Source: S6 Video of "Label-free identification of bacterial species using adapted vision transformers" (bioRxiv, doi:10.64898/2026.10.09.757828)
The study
The authors film bacteria in narrow microfluidic traps ("mother machine" type) with medium flowing past, and train deep learning models to name the species from phase-contrast time-lapses alone. They also filter the images computationally to approximate a microscope objective with a lower numerical aperture (NA).

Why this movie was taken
It shows one clinical isolate of Enterococcus faecalis, EL4825, from the Clear medium set (precultured in Mueller–Hinton medium, imaged at 30 °C). There is no stain or fluorescent label; grey levels are phase contrast. The 15 columns, which appear to be the same trap, run from NA 1.45 unfiltered (left) through simulated NA 1.40 and 1.30 down to 0.10 (right). Only the left column is as recorded (100× oil objective); the rest are Fourier-filtered copies. There are 60 frames, one every 2 min, 0 to 118 min, with a printed clock. No scale bar; the trap crop used for analysis is about 1.45 µm wide.

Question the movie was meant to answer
What do the cells in this trap do over the recording, and what can be seen of them at each simulated NA?

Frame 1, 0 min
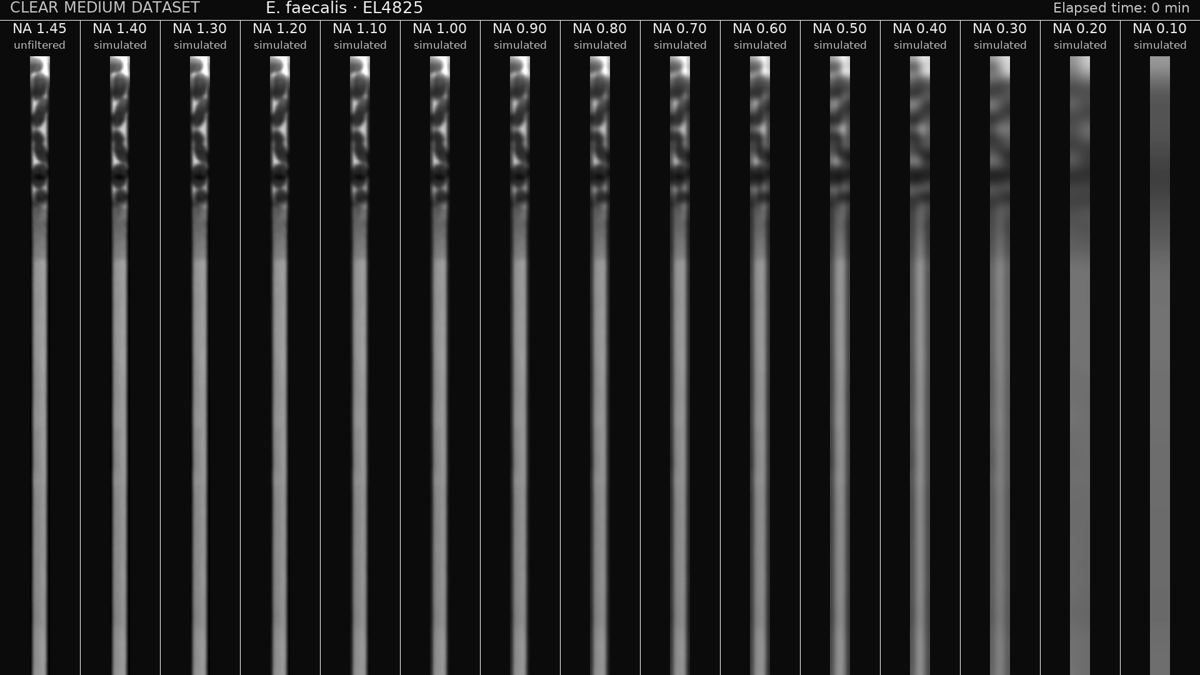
Enterococcus faecalis is a non-motile, Gram-positive ovococcus. From other work, each cell elongates modestly by inserting peptidoglycan around midcell, then FtsZ-guided wall synthesis builds a septum across it. Daughters often stay joined as pairs or short chains until hydrolases, chiefly AtlA, cut the septal wall (PMC5542707). In earlier work from this kind of chip, a physical stop juts from the wall at the inner end of each trap and holds cells while letting fluid pass (PMC12416834). New cell mass should therefore push neighbours toward the open end. The recording tests whether this isolate grows, divides and packs in a recognisable way, and how much of that survives loss of optical resolution.

At the start, a compact group of roughly eight cells is packed against the stop, which itself looks like a small pale round body beyond them; the rest of the trap is empty of cells. The cells are round to oval, and several sit obliquely or staggered, since they are narrower than the channel and short enough to tilt. Dark constricted pairs suggest cells in division or daughters still attached, though one frame cannot separate these from cells merely touching. Near the outer end, a broad round body with a very dark centre may be two cells overlapping. Growth rate is also unreadable yet.

In the filtered copies, cell outlines and the gaps between neighbours stay clear to about NA 0.70, soften by 0.50, and largely merge by 0.30. At 0.10 only a dark zone marks the group, so biomass is still located but cell shape is lost.

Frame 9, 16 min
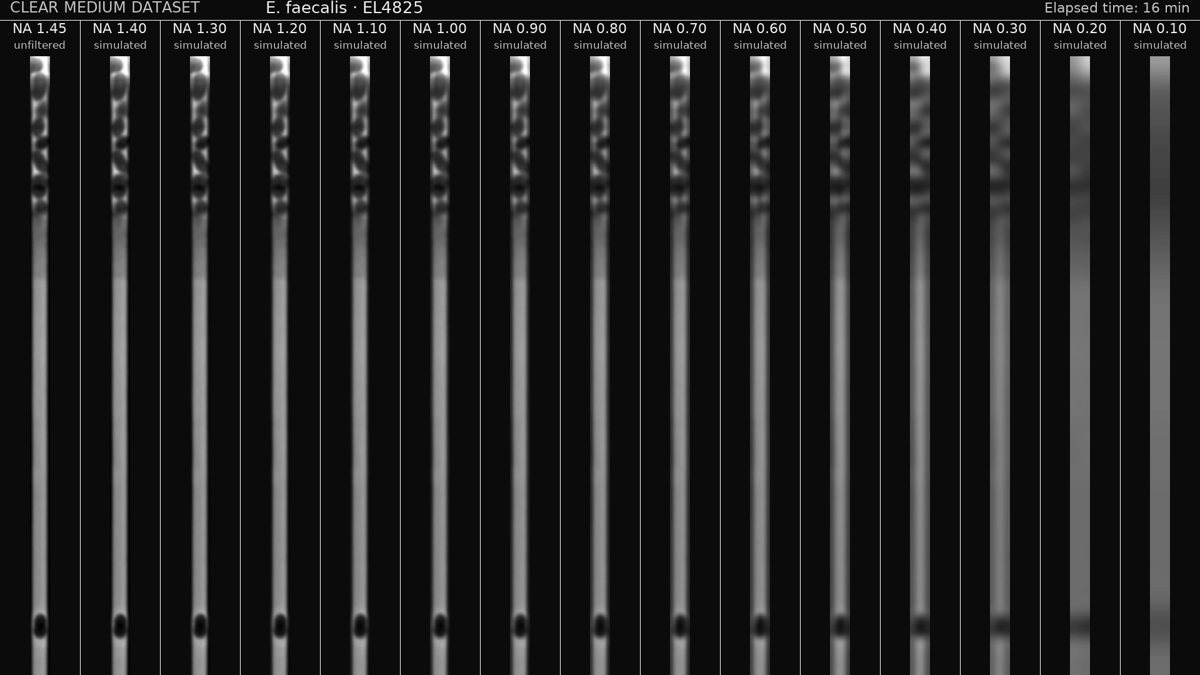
The resident group grows outward at first, then stalls as its middle cells repack. Its outer end advances steadily by about 6% of the group's length up to 10 min, but adds only about 1% more by 16 min, while the large oval cell against the stop barely shifts. The stall begins when a mid-group oval swings across the trap between 10 and 12 min and fills the gap beside its inner neighbour, so cells tilting into free space probably absorb the new mass. The middle now shows more short bodies and constrictions that may mark septation, although rotation of paired cells could look similar. Length therefore understates growth here and cannot yet give a doubling time.

A separate oval cell enters at the far, open end by 12 min and is closer to the group by 16 min. It lies far beyond the residents, so it was not born from them in place. As enterococci are non-motile, medium flowing toward the stop probably carried it in. Isolated, it stays detectable as a body to NA 0.20 and as a faint smudge at 0.10, though its outline is already blurred by 0.30.

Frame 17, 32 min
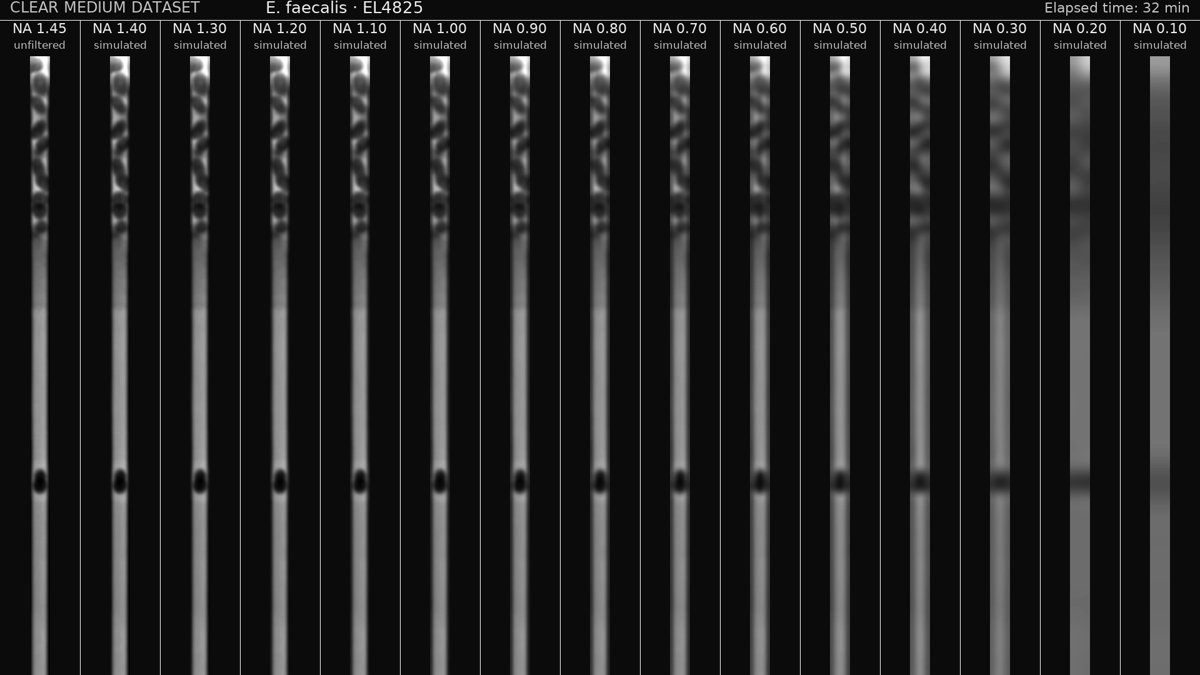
The resident enterococci first settle back toward the stop, then expand clearly. Between 16 and 18 min nearly every resident shifts inward by about 1% of the group's length while the stop stays fixed, so the packing tightened rather than the trap moving. The outer end then advances almost every step, leaving the group about 12% longer than at 16 min, against 7% before. This may be faster growth, or less slack for new mass to fill before it pushes outward. The large cell against the stop holds its place but rounds up, shortening by roughly a fifth, probably by turning or being squeezed as its neighbour shifts. Most of the new length comes from cells in the middle, where slanted oval bodies lengthen and pairs are more evident, as expected if cells elongate and daughters stay joined. No single division can be followed securely.

The lone cell pauses briefly, then drifts about six of its own lengths toward the group in uneven steps. It shows no clear elongation or constriction. Its approach, against the direction of the residents' expansion, supports transport by flow, with wall contact probably causing the unevenness.

At NA 0.30 both movements remain trackable, but the internal rearrangement does not; at 0.10 only faint, broad dark zones shift.

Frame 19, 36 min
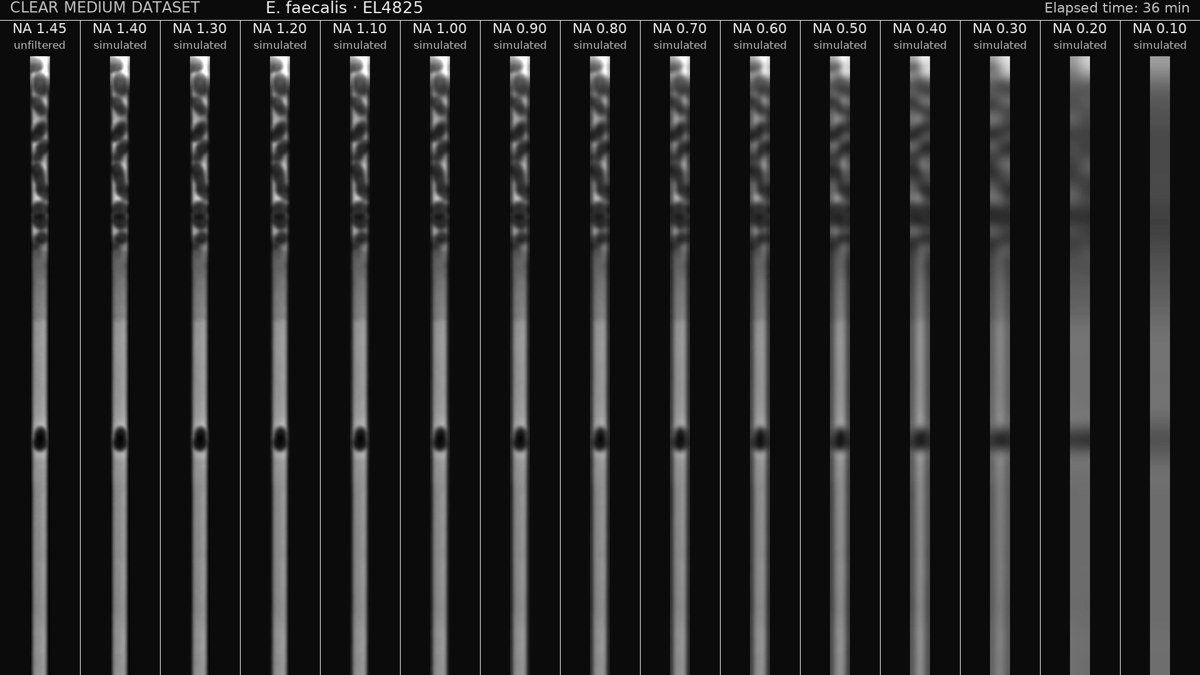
The resident enterococci now turn new mass into displacement more quickly, lengthening the group by about 6–7% in 4 min, against 13% over the previous 16 min. The large cell at the packed end stays put, the slanted cells in the middle shift slightly, and the outermost cells shift most. That graded movement fits growth spread through the group rather than confined to its tip. If sustained, this pace would double the group's length in roughly 45 min, but two steps cannot separate faster growth from tighter packing. The round dark body near the outer end looks more clearly two-lobed, probably from septation or a tilting pair; separation is not shown.

The lone cell moves nearly two of its lengths toward the group, faster in the second step, still without clear elongation or constriction. Transport closes most of the gap, growth the rest. The shaded zone ahead of the group advances with it but holds no distinct cells, so it is not counted as biomass.

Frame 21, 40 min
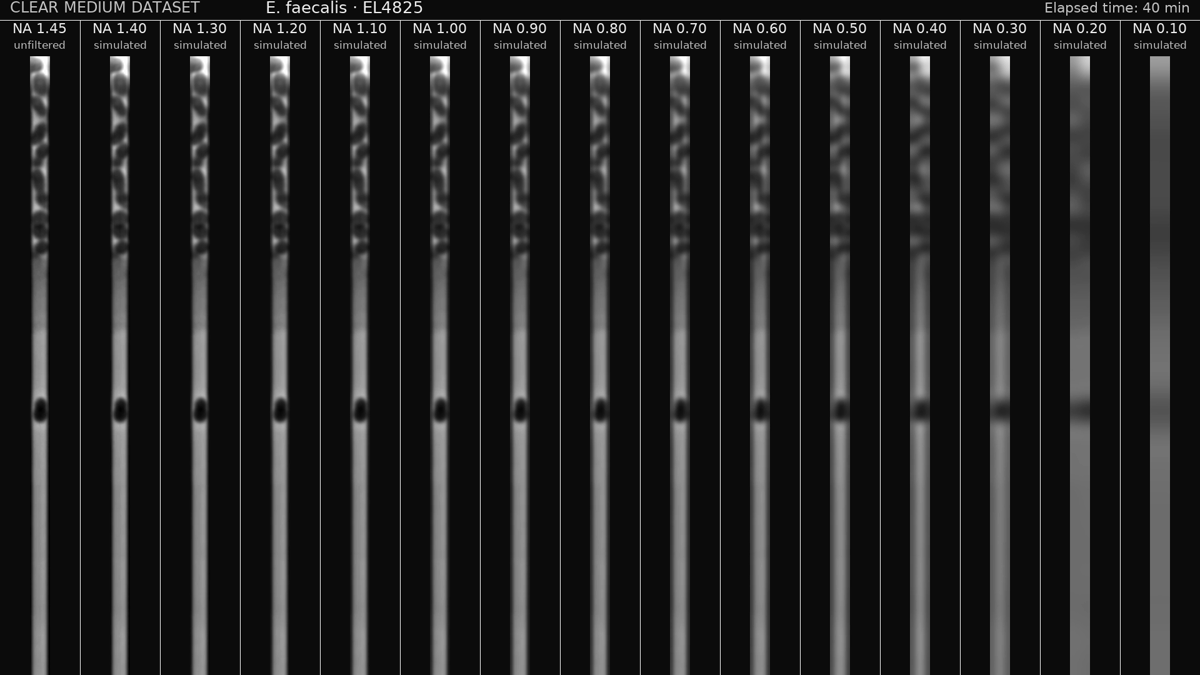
The resident enterococci keep converting growth into outward displacement at close to the last pace, lengthening the group by roughly 5% in 4 min, in two similar steps. The sustained pace makes a brief release of packing less likely, but length alone still gives only a rough doubling time of 45–60 min. Cells near the packed end barely shift and outer cells shift most, again fitting growth spread through the group.

In the outer half, a long slanted body now looks like two ovals with a narrowing between them. A septum closing is the likely cause, though rotation of a linked pair could also expose the junction. The rounded body beyond it no longer looks clearly two-lobed, which weakens the earlier septation reading and favours tilting or overlap. The narrowing blurs below about NA 0.50.

The lone cell covers just over one length, moving about three times farther in the second step, with no measurable elongation. Such uneven motion fits flow with intermittent wall contact.

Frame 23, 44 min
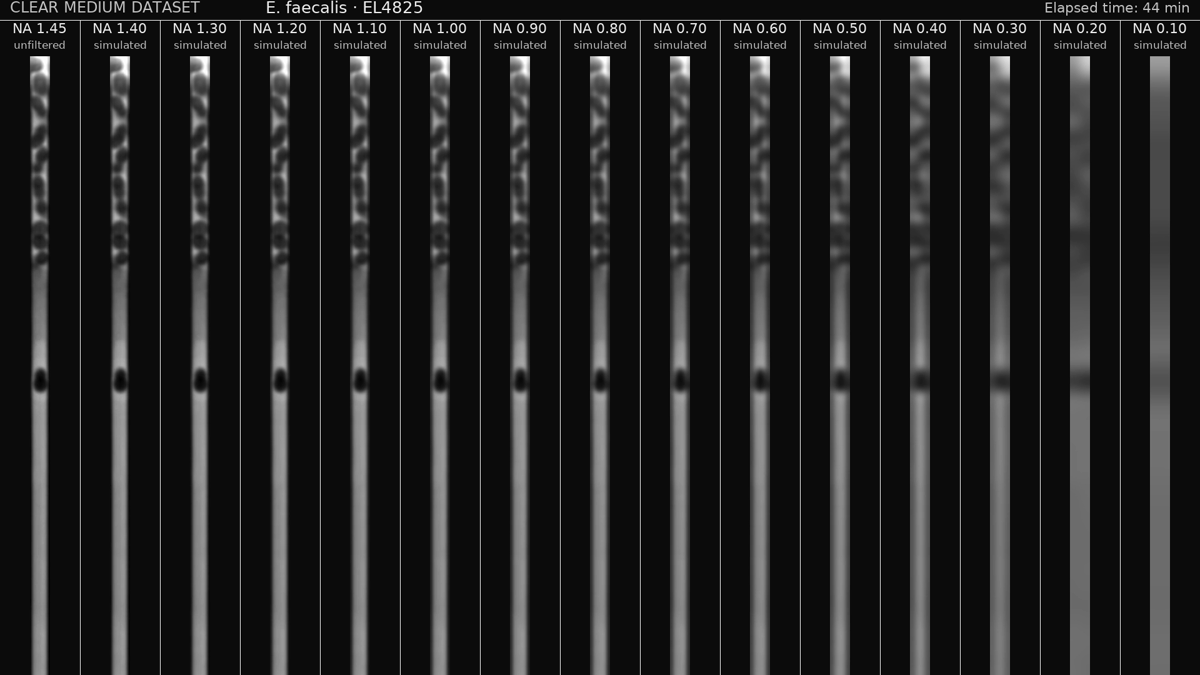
The resident enterococci keep growing at the same steady pace, again lengthening the group by about 5% in two near-equal steps, which fits the earlier 45–60 min estimate. Cells at the packed end stay put and displacement builds outward, but not evenly: roughly a third arises between the two ovals of the formerly single slanted body. Their centres move apart by about a fifth and the notch between them deepens. This strengthens the division reading, probably a closing septum with daughter walls rounding into new poles. Rotation of the pair could still contribute, and whether hydrolases have cut the wall cannot be seen. The notch remains traceable to about NA 0.50 but not at 0.30.

The rounded body beyond them is pushed outward with its lobing still ambiguous. The lone cell moves just over one length closer, now faster in the first step, with no measurable elongation. Irregular transport still explains this better than growth.

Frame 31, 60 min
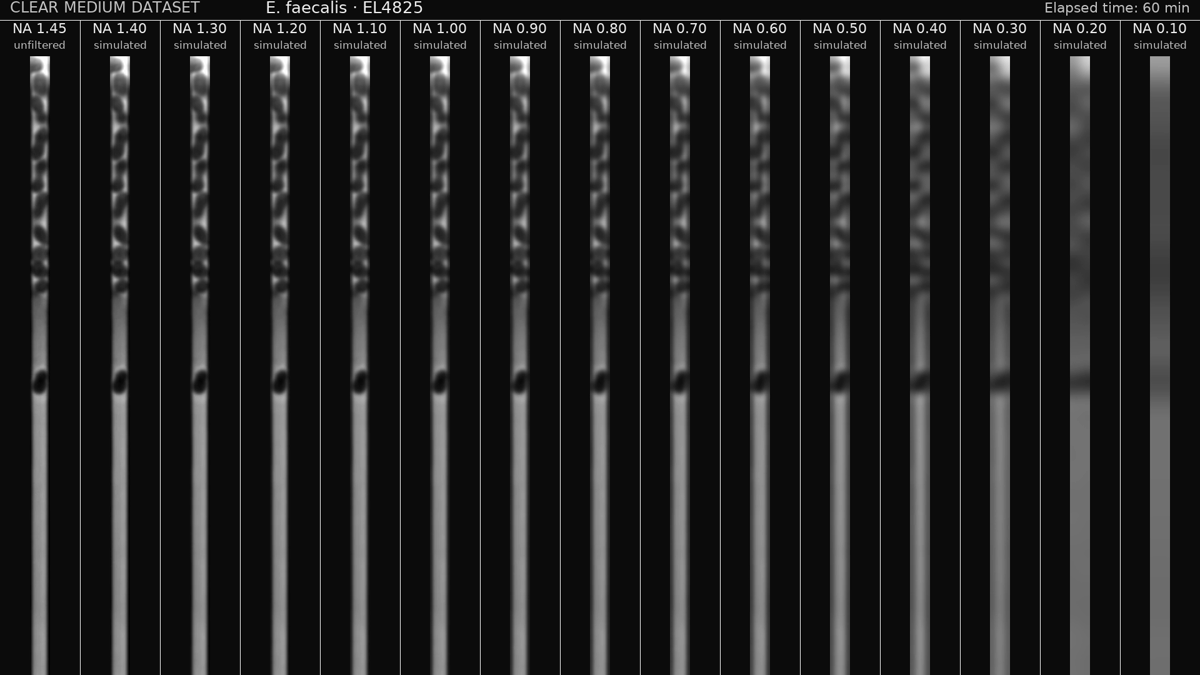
The resident enterococci keep growing and dividing, but the group lengthens only about 13% in 16 min, a doubling nearer 90 min. The earlier 45-60 min estimate was therefore too short, or packing is absorbing more of the new mass again. The two ovals in the outer half move well apart, and a bright gap now lies between them. Late in the interval both tilt, and the inner one looks longer. This favours completed division followed by regrowth of a daughter, though a flexible wall link could remain. The gap blurs below about NA 0.50.

Two more bodies resolve. In mid-group, a short slanted cell with a small lobe becomes two round, dark cells meeting at a narrow junction, probably a second division. Nearer the outer end, the broad round body loses its dark centre, lengthens and gains a side notch, as expected if two overlapping cells or sisters slide apart; which of these it is cannot be told.

The lone cell stops approaching. It sits nearly still until 48 min, moves inward about a third of its length by 52 min while turning obliquely, then moves back outward somewhat more slowly than the group, without clear division. The turn and reversal come as the shaded zone ahead of the group reaches it. That zone may therefore hold displaced fluid or poorly resolved material passing on the push, rather than being only an optical halo; changed flow could also explain it. The tilt remains detectable at NA 0.30.

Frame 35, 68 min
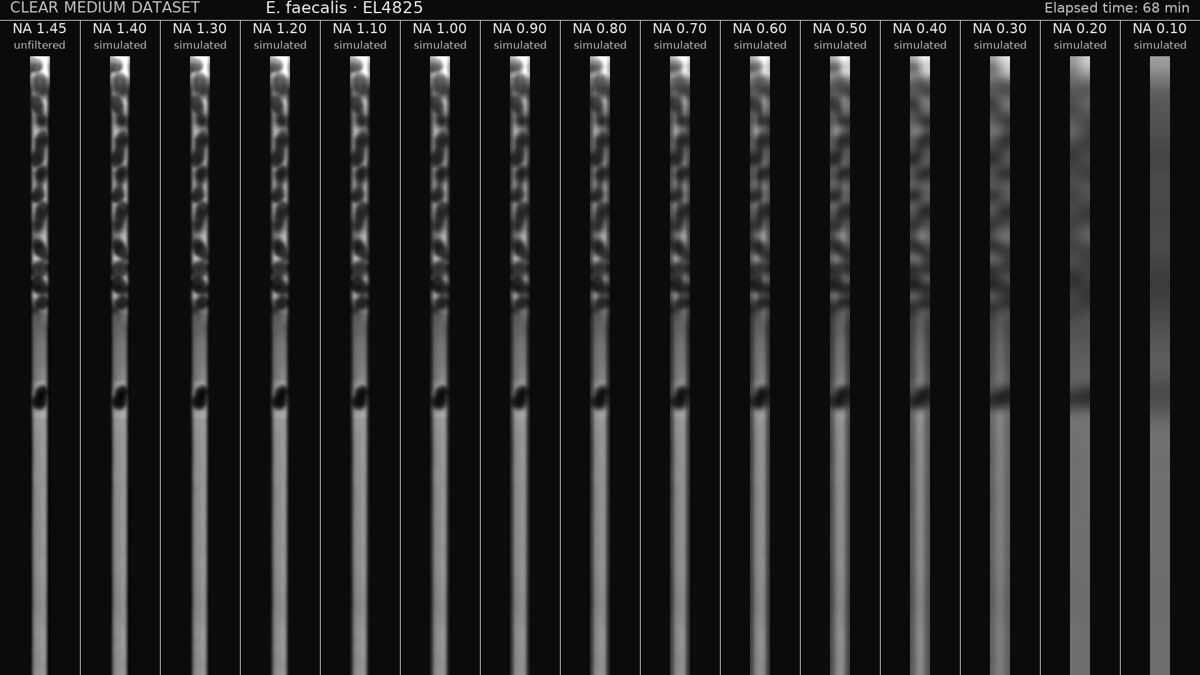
The resident enterococci keep growing, lengthening the group by about 6-7% in 8 min. That matches the slower pace of the last interval, so a length doubling near 85-90 min now looks more representative than the short 36-44 min burst. The large cell at the packed end stays put and displacement builds from cell to cell outward, again fitting growth throughout the group. The inner of the two separated ovals continues to lengthen and is pushed away from its partner, supporting regrowth after division. It may be narrowing near its middle, a possible next septum, but tilt could mimic this.

The lone cell now retreats almost in step with the outermost residents, keeping its gap nearly constant. Such coupling makes a chance change in flow less likely. Displaced fluid or poorly resolved material in the shaded zone probably transmits the push. Its outline becomes slightly two-lobed without measurable lengthening, so constriction and turning remain indistinguishable. The joint retreat is trackable at NA 0.30; the lobing is not.

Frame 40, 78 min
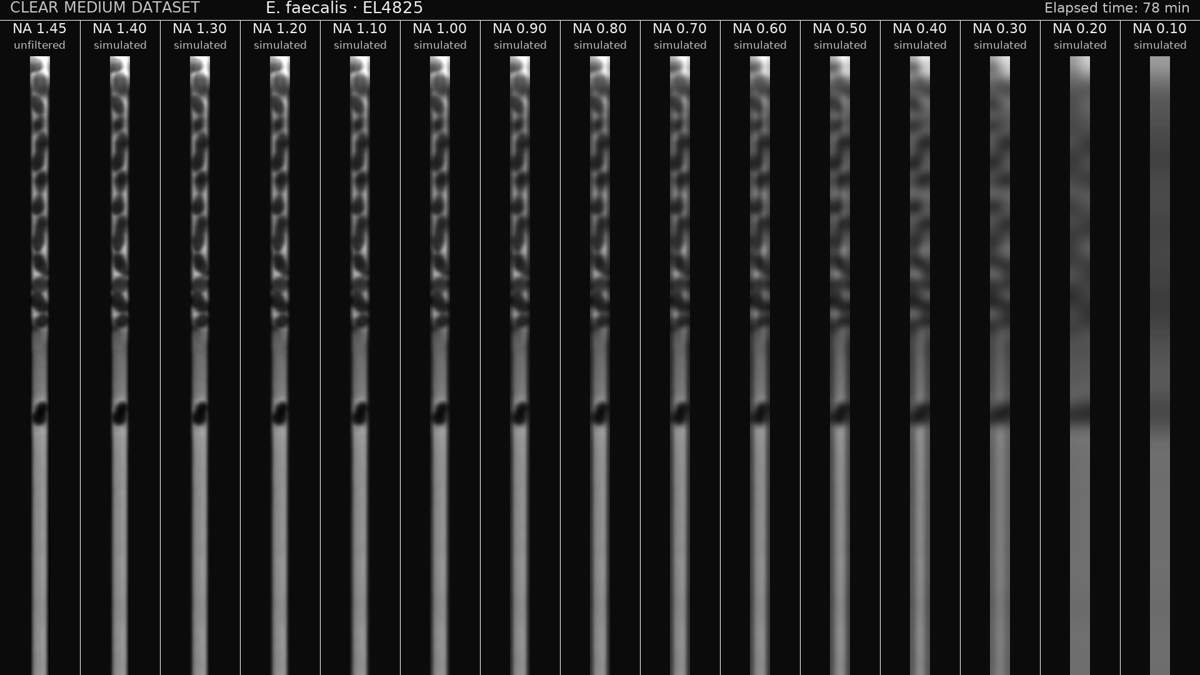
The resident enterococci keep growing at the slower pace, lengthening the group by about 7% in 10 min, so the length doubling is now nearer 100 min. Growth still adds up along the trap: the large cell against the stop hardly moves, mid-group cells shift a little and the outermost shift most. The two round mid-group cells now separate: a bright gap opens between them at about 70 min, as the outer one shifts away and the long oval beyond straightens. This completes a probable second division. Just beyond the large cell, a curved, slanted body gradually resolves into two rounder ovals with a narrow junction. This probably marks daughters rounding at a closing septum, and shows division near the stop too; straightening of a bent pair could contribute. The elongated oval in the outer half lengthens by roughly 15%, faster than the group, although straightening adds to this. Its possible waist persists, but it has not split.

The lone cell retreats almost as far as the outer residents, in small steps, so transmitted push remains the best explanation. It stays faintly two-lobed without clear lengthening or separation. At NA 0.30 the shared retreat can be followed, but the new junction near the stop cannot.

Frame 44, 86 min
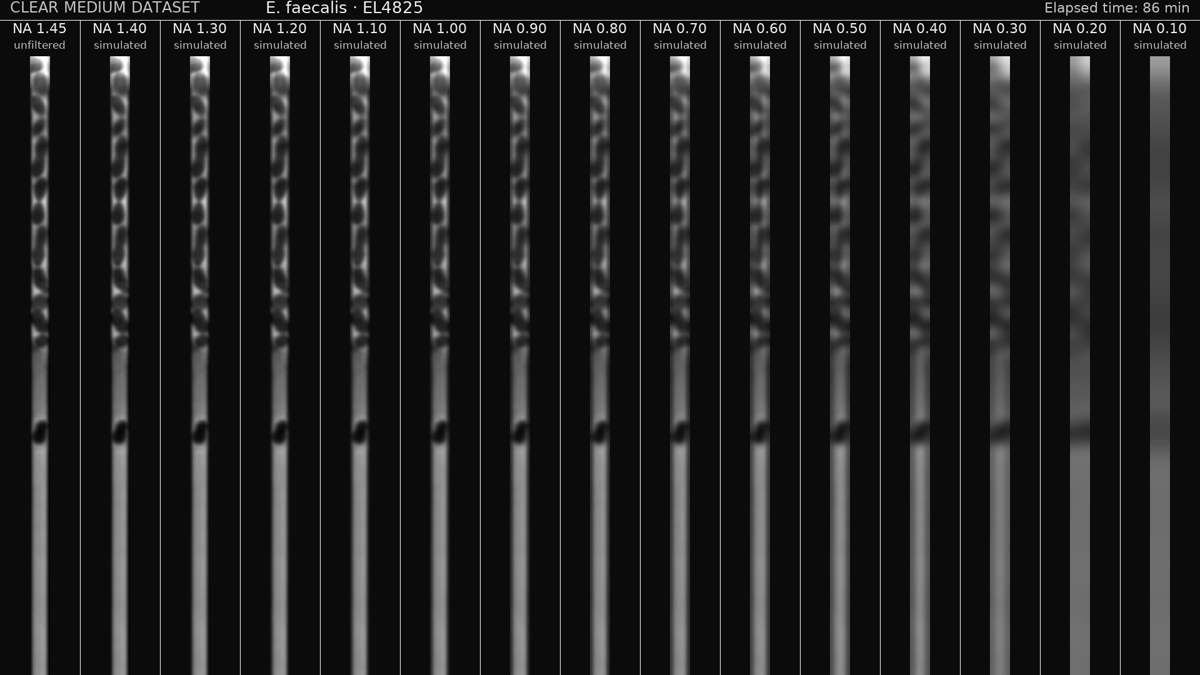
The resident enterococci keep growing throughout the group, lengthening it by about 7% in 8 min. That puts the length doubling near 80 min, so the slower pace of the last interval was not the start of a lasting slowdown; packing probably makes short estimates swing. The large cell against the stop stays fixed, and displacement accumulates gradually along the mid-group to the outermost cells. The two rounded ovals in the middle move apart by roughly a tenth and the bright gap between them widens, as expected if they are separate cells whose poles are pushed apart. The elongated oval farther out lengthens by more than a tenth, outpacing the group. The long, slanted, two-lobed body nearer the stop lengthens less. Neither has clearly split.

The lone cell retreats in even steps, almost matching the outermost residents. It has shown no clear growth or division since about 16 min, while the residents nearly doubled their length. It is probably lagging or damaged, though tilt could hide modest elongation.

